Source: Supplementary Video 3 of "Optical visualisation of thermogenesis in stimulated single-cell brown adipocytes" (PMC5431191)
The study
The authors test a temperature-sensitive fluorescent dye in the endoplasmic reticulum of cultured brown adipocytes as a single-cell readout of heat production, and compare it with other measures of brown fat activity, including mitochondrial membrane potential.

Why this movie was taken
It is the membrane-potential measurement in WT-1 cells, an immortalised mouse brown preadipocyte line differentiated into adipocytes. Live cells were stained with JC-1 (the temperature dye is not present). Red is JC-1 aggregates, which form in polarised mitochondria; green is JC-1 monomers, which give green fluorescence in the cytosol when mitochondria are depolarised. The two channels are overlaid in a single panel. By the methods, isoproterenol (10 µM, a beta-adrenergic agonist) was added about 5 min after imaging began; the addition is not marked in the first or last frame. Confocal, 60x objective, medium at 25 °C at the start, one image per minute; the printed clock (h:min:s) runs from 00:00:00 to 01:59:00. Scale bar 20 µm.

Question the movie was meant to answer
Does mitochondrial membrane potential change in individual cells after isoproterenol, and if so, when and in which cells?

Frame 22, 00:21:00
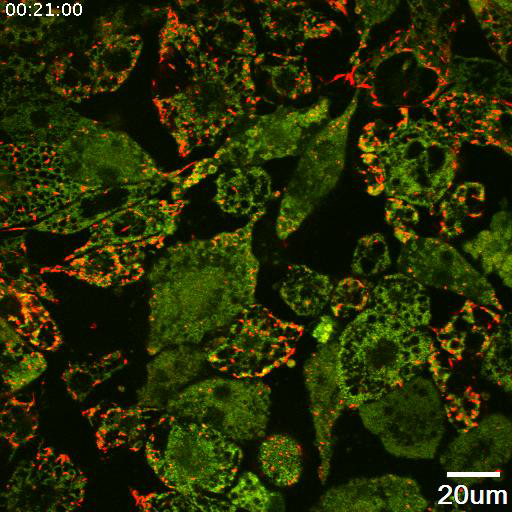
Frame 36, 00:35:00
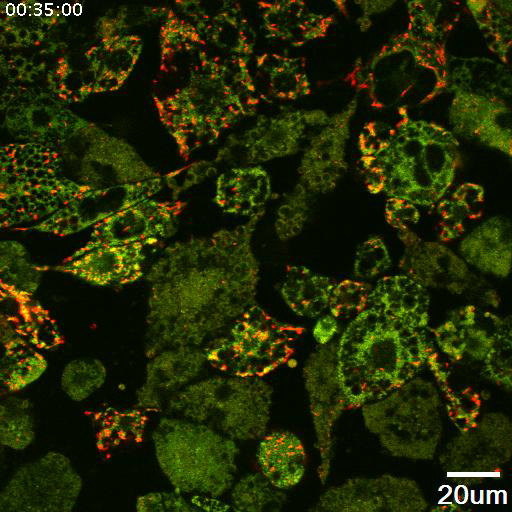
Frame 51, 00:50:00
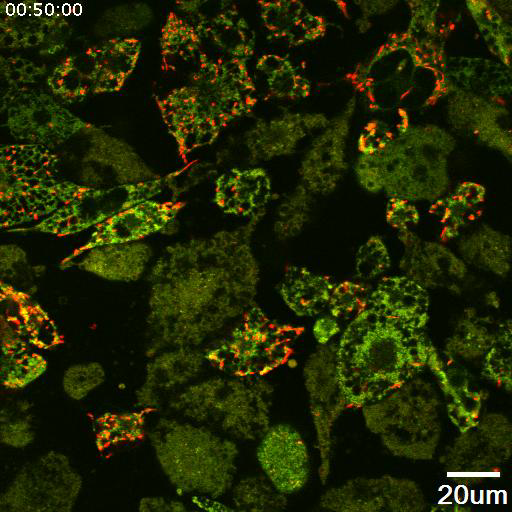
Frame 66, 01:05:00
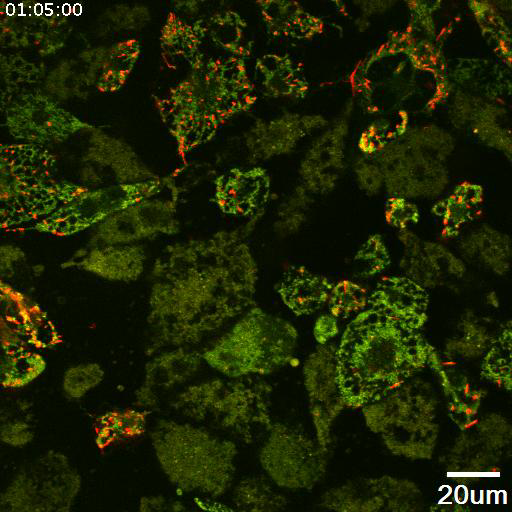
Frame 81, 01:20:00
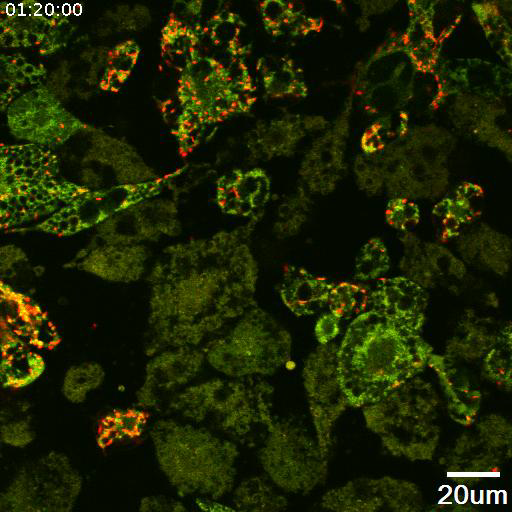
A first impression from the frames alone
Mitochondria in the survivor's thin processes seem to lose and regain JC-1 aggregates within minutes. Seen: in sampled close-ups the outer (left-edge) process is aggregate-rich at about 44 min, mostly monomer at 50-54 min, and aggregate-rich again at 57-61 min. The opposite process is aggregate-rich at 50-54 min, mostly monomer at 57-61 min, mixed at 64-68 min and aggregate-rich at 71 min; it looks mostly monomer again at 110 min, with aggregates back by 112 min. The two ends do not switch together, which argues against a single field-wide focus shift. The notes report no recovery in whole collapsed cells; this would be local, reversible depolarisation in a cell that survives. Known: single mitochondria can show transient potential flickers. Inference: survivors may recover from local events that become irreversible in other cells. Mitochondria moving along the process, or the thin process tilting out of focus, could look the same.

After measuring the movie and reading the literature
Mitochondria in one cell's arms recharge in place
In one brown fat cell that never collapsed, mitochondria in a thin arm appear to lose their electrical charge and regain it in the same places twice within an hour, and the arm at the other end does something similar at different times.

What could not be shown comes first. There is no vehicle JC-1 movie, second dye, z-stack or laser-dose series, so neither the cause nor any role of isoproterenol can be tested. A field-wide search found 5 of 63 small red sites with a loss-and-recovery pattern (7 events), but randomly pairing red and green from different sites gave about as many (mean 5.1 sites, 5.5 events). I therefore make no claim that this is common. The finding is one cell, with one outside parallel.

That cell is elongated and droplet-filled, at the left edge, and keeps its mitochondrial pattern to the last frame. In its left process a red rod at frame 47 turned yellow at 48: green tripled in one minute (19 to 60), while red had lost only about 15% and then faded over several minutes. By frame 60 red was back and green low. A second loss began at 80; red returned briefly at 97-99 and lastingly between 105 and 113. The red sites afterwards lay within about a pixel of where they had been. The right process turned green at 57-58, showed red spots from 65-66, and turned green again at 111-114 while the left was recovering. Its red regain is weak in the region mean, so I count one partial cycle there.

A focus change would dim both channels together. On the left, green rose as red began to fall, and six neighbouring regions hardly moved. Transport could hide between one-minute frames, and stays open for the right process, but does not explain a green jump on an unmoved rod. The left thread reaches the image edge, so part of it may belong to an unseen cell. Red and green along the processes are not negatively correlated overall; the case rests on the sequence of steps.

In the human forskolin movie one fixed filament, of unknown cell type, switched about 16 times with channels moving oppositely (r = -0.94). Its blinking started late and became more frequent, so light damage is a serious candidate trigger.

The paper plots mostly sustained whole-cell changes. In its FCCP experiment many JC-1 ratios drift back, so a falling ratio alone would not prove recovery; here red itself regrows. Brief flickers of single mitochondria are known from astrocytes and elsewhere. What is left as new is the setting and the long cycles at fixed sites, in one cell.

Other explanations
1. Focus or tilt (about 5% left, 15% right): predicts both channels falling together. On the left green triples as red begins to fall, and neighbours stay steady.
2. Transport of polarised mitochondria (about 10% left, 25% right, as sole cause): a fast arrival could hide between frames, as at frame 105. It does not explain the green jump on an unmoved rod at 48. On the right, spots shift and red regain is weak, so it remains open.
3. Another cell's process overlapping (about 10%): the left thread reaches the image edge. This changes whose process it is, not the local recovery.
4. Compression or chance pairing of unrelated red and green changes (about 5% for the left process): the field-wide detector is no better than such pairing, but the 15.8x step at 48 and repeated site positions are hard to get this way.
5. Light-driven flicker of JC-1-loaded mitochondria (about 40% as trigger; concerns cause, not existence): Video 6 blinking starts after about 70 min and grows more frequent, which fits cumulative exposure, but also slow drug action.

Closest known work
Nearest opened: PMC3228761 (passages): spontaneous transients of individual mitochondria in intact astrocytes, coincident with depolarisation, mean duration of the pH transients 71 s. Same: local, reversible, independent of neighbours. Differs: cell type, dye, and duration (here about 1 to 24 min).
PMC8278022 (opened, passages): says spontaneous transient depolarisation of individual mitochondria is widely observed from plants to mammals.
PMC5518710 (opened): same WT-1/isoproterenol system with TMRM; a depolarisation wave, then whole-cell depolarisation. No repeated local recovery in the parts read.
PMC5680398 (opened, passages): norepinephrine gives depolarising and hyperpolarising populations in brown adipocytes; no repeated local recovery in the passages read.
PMC4244163 (abstract only): light-induced reversible flickers in mouse myotubes.
PMC4655370 (abstract only): stochastic flickers used to outline mitochondria.
Left as new: the cell type and setting, and the long cycles at fixed sites, in one cell.

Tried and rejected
Field-wide detectors: they recover the left and right events, but the nulls in a check show they cannot count such events reliably (Video 6: 4 of 24 sites, mismatched mean 2.9, time-reversed 2). Of their other hits: a droplet-cell corner at x about 85, y about 125 lost and regained a red spot at the same place around 104 and 112, suggestive only; an upper-right tip at 82-88, weak; a top-edge process at 57-66, ambiguous; Video 6 body hits, motion or crowding. The Video 6 anticorrelation map is not used: its own shifted-channel null is high (98 of 194 at r<-0.3). Overall channel correlation along processes was uninformative. The first background choice gave negative green before frame 36; left-process numbers use local background instead.

